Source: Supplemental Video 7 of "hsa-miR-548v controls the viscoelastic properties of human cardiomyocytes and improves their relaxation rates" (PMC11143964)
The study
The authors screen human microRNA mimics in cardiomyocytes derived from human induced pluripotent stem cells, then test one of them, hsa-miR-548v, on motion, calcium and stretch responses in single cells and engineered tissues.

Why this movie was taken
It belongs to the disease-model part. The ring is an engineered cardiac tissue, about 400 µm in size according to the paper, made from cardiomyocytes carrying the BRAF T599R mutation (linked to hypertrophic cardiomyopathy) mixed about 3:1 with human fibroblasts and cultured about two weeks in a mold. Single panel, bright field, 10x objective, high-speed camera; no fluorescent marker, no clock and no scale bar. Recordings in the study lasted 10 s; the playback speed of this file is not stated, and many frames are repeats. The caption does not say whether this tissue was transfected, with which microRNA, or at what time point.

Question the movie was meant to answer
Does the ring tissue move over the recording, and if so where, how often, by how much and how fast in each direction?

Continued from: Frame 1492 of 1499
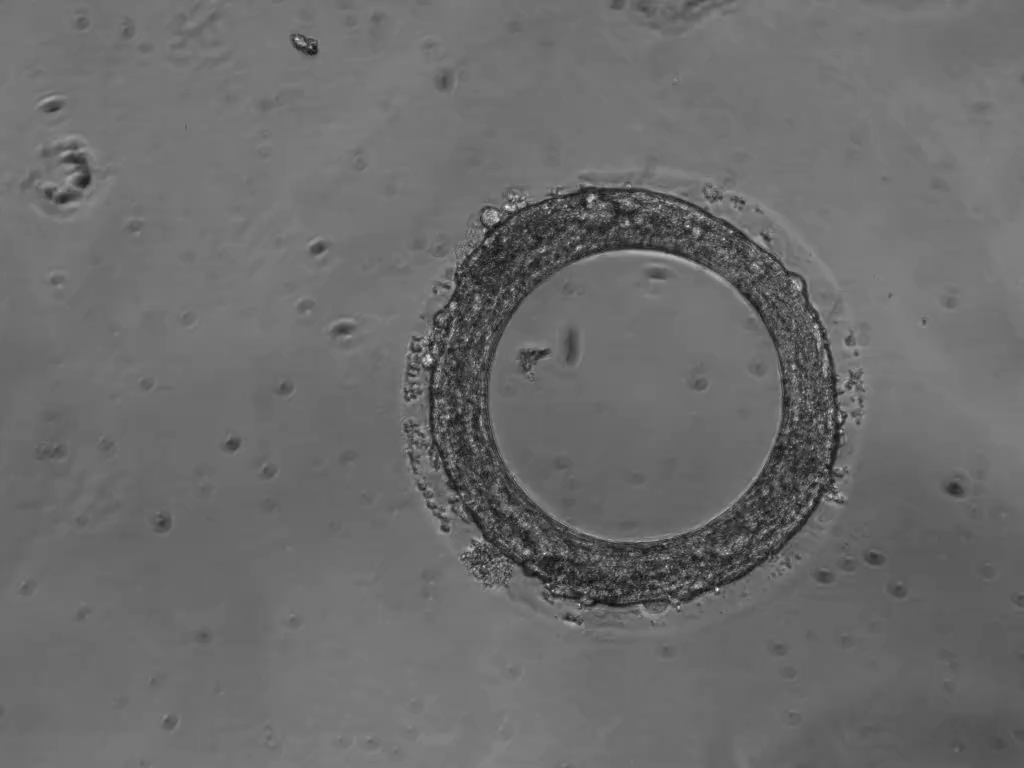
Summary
The ring works as a small circular heart muscle. Excitation probably spreads through gap-junction-coupled cardiomyocytes, released calcium lets myosin shorten the band, and calcium removal plus stored elastic strain re-lengthen it. It beats nine times, with onsets near frames 28, 194, 359, 527, 693, 860, 1028, 1195 and 1363, and intervals of 165–168 frames. Each beat narrows the opening by 16% (30% of its area), peaks about 20 frames after onset and is almost over within 60 frames. The muscle then rests for about 107 frames at a length that stays within 0.1% across the recording. Depth and timing repeat throughout, so calcium release, store refilling and crossbridge detachment probably recover fully each time. A debris clump in the opening is carried inward and back with each beat examined, so the muscle probably squeezes a soft central support, as in comparable rings around a hydrogel pillar (PMC11001295). That support, with fibroblasts and matrix, likely supplies recoil. Neither the mutation nor any microRNA can be credited with this behaviour without a control.

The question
Yes, the tissue moves: inner and outer edges go inward around the whole circumference, then back (frames 28–87; repeated to 1363–1422). It beats nine times, every 167 frames, or about 0.9 per second if the file evenly spans 10 s. The opening narrows 16% and the outer diameter about 10%; one side of the inner edge travels up to about 1.5 times as far as the other. If the outer diameter is 400 µm, the inner edge moves roughly 23 µm. Shortening from 10 to 90% takes 11–12 frames and re-lengthening 24, and peak inward speed is about twice peak outward speed. On the same scale and 10 s assumption these peaks are about 300 and 150 µm/s. Place, count and relative size are answered clearly; absolute rate and speed only partly, lacking clock and scale.

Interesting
1. The wall widens by only about 3–5% as its perimeter shortens by about 13%, too little to keep its projected area. The tissue may thicken in depth, perhaps because myofibrils run around the ring. I am confident of the area loss, less of the cause. Side-view or light-sheet imaging with α-actinin staining would test it.

2. Beat intervals vary by only about one frame (SD), which could mean external pacing or one dominant pacemaker region. Three other rings filmed in this study beat at quite different intervals (about 99, 118 and 247 frames), which leans toward each ring's own pacemaker, though their treatments are unknown. In every beat the side opposite the thinner wall reaches half-shortening about two frames before the thinner side. This could mark the direction of spread or uneven stiffness. Recording without stimulation, adding ivabradine and fast voltage mapping would help separate them.

3. Relaxation starts slowly, then speeds up, giving rounded troughs in every beat. Crossbridges may hold while calcium falls, then detach together; slow calcium removal, tissue viscosity or the support could also contribute. The shape is fairly certain, the mechanism a guess. BRAF T599R tissues have elsewhere shown shortened twitches (PMC4718533), so simultaneous calcium and force recording, with an isogenic control and a myosin inhibitor such as mavacamten, would test any link to the mutation.

